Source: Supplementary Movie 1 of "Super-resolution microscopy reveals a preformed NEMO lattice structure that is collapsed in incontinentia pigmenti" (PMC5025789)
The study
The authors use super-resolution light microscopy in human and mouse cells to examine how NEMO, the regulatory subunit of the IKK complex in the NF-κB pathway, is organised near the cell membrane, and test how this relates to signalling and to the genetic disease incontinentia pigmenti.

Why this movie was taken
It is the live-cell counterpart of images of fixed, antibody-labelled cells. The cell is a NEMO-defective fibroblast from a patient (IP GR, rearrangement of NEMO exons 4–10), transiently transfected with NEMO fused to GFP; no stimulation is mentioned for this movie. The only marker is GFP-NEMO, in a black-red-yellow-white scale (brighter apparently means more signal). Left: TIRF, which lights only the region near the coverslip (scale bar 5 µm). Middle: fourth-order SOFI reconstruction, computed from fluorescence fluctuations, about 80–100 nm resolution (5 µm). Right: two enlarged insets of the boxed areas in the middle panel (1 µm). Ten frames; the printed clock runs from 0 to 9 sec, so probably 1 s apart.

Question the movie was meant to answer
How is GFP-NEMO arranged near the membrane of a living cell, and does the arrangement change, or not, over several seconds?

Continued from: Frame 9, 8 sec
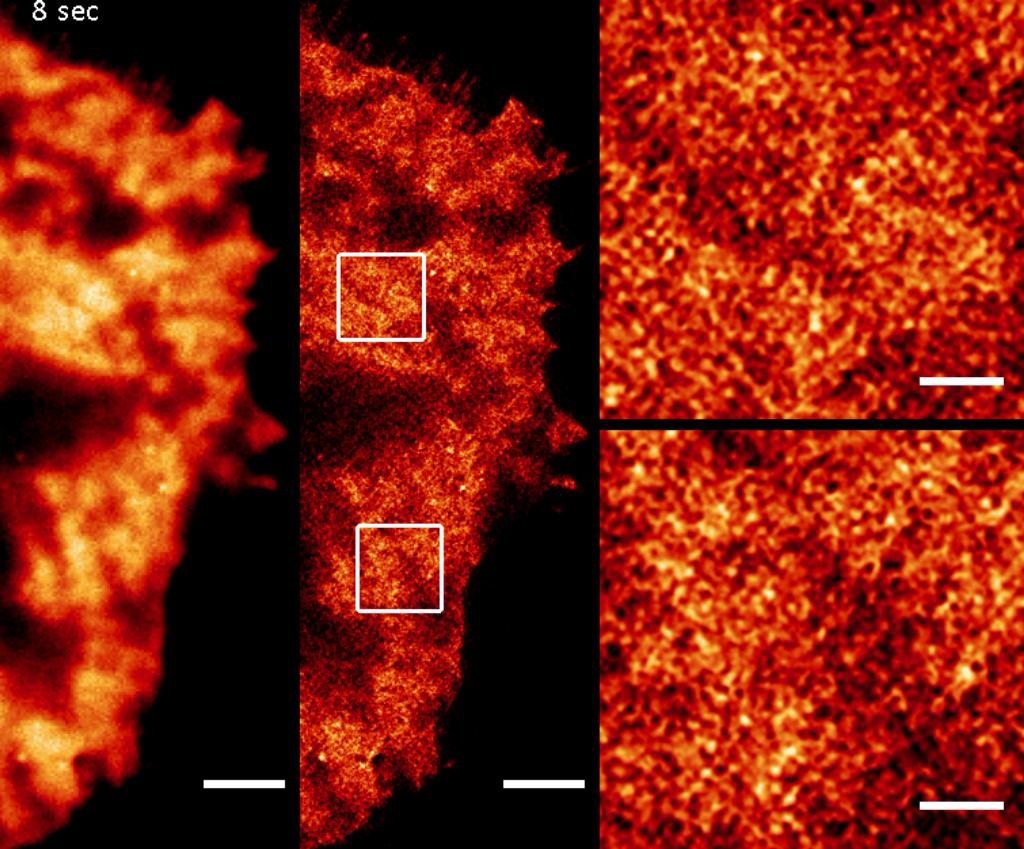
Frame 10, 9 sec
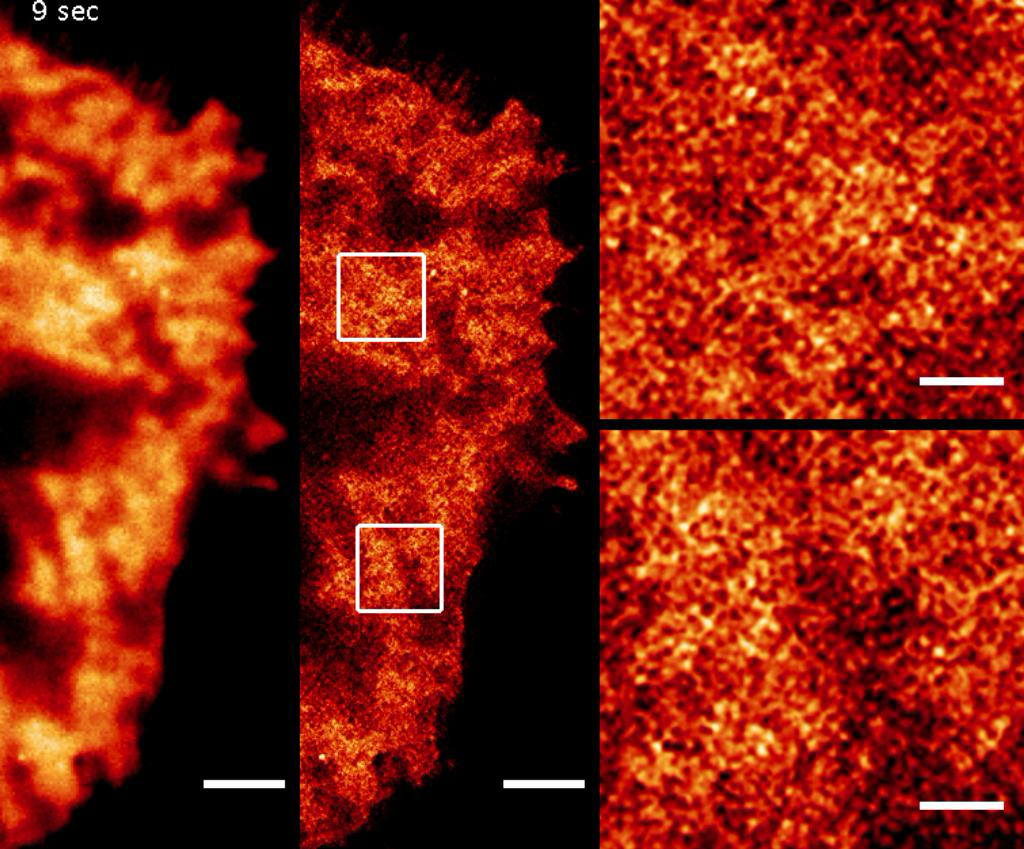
The resting cell ends the movie with its near-membrane NEMO still dispersed and its adherent outline almost unchanged. Its total signal has slipped by about a tenth since the start, evenly enough to be probably GFP bleaching rather than NEMO leaving the membrane. The spot near the margin has already gone again, so this was another brief visit, probably by a vesicle or small mobile cluster. The spot beside the upper area stays in place, as does the one at the cell's lower end, now at its clearest; the small one about 2 µm from the upper spot has also sharpened. These are consistent with tethered objects, some still gaining NEMO or moving closer to the coverslip.

In the lower area, the NEMO-poor zone deepens, yet most segments are redrawn. A branching chain about a micrometre long appears at its outer side, but similar chains lasted only one frame, and no later frame can test this one.

Over nine seconds, then, NEMO's micrometre-scale distribution outlasts its fine arrangement, and the ten fine patterns behave as nearly independent images. Mobile GFP-NEMO plus reconstruction noise explains this most simply, though a lattice remodelling within a second, or a faint one buried in noise, cannot be excluded. A static 100 nm lattice is not supported.

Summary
NEMO holds IKKα and IKKβ and binds ubiquitin chains; in other work, cytokine receptors trigger such chains and NEMO gathers into puncta with active IKK, appearing within 5 min of IL-1 and peaking near 10 (PMC9402427). Here, in an apparently unstimulated patient fibroblast, GFP-NEMO stays dispersed along the adherent underside and into the marginal protrusions throughout 0–9 sec. The cell's outline and its micrometre-scale NEMO-rich and NEMO-poor areas barely change, apart from a gradual loss of about a tenth of the signal, probably bleaching. At SOFI resolution most short segments and gaps are redrawn every second. The longest chains, as at 5 sec in the upper area, are untraceable a frame later.

A few compact spots behave separately. One beside the upper area holds its position and contrast from 0 to 9 sec. One beside the lower area is bright at first, fades from about 3 sec, and is lost from SOFI at 7 and from TIRF at 8. At the cell's lower end, one spot disappears by 3 sec while another emerges at 2–3 and strengthens to the end. Near the margin, a spot visits at 5–6 sec and one returns at 8. No general recruitment into puncta follows, though nine seconds would be short for it.

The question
The movie answers partly. Near the membrane, GFP-NEMO forms a continuous pool that SOFI renders as a dense mottle of short, partly joined segments and gaps, with a grain of about 100 nm. Its coarse distribution is stable: zones wider than about half a micrometre match well between any two frames. Its fine arrangement is not: in both enlarged areas the 100 nm pattern is almost uncorrelated from one second to the next, and averaging all ten frames cancels it nearly as independent images would. Compact spots, and more weakly the thread-like protrusions, do repeat, so the reconstruction can recover strong stationary features. This argues against a high-contrast lattice fixed for seconds. It does not exclude a faint lattice buried in noise or one rearranging within a second: good fourth-order SOFI needed thousands of camera frames in another live-cell study (PMC5187410), so a one-second image may be noisy. Without a free-GFP or fixed-cell control, the network remains unproven.

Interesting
First, some compact spots stay for many seconds, some fade over several, and others last one or two. They may be docked and passing vesicles, or small NEMO clusters, perhaps bound to ubiquitin. I am confident of the behaviours but unsure of identity. Faster two-colour TIRF with vesicle or ubiquitin-chain markers, and a ubiquitin-binding NEMO mutant, would test this.

Second, both enlarged areas contain a NEMO-poor zone that persists from start to end. An organelle or raised membrane could exclude or lift cytosol there; good confidence in the zones, low in their changing depth, since regions elsewhere fluctuate as much. Membrane dye, free cytosolic fluorescent protein and multi-angle TIRF would separate membrane height from NEMO abundance.

Third, GFP-NEMO reaches the pointed and thread-like marginal protrusions. This could be simple cytosolic filling, which I favour, or binding to membrane or actin. Comparing the ratio to free fluorescent protein, and FRAP recovery inside protrusions, would distinguish these.

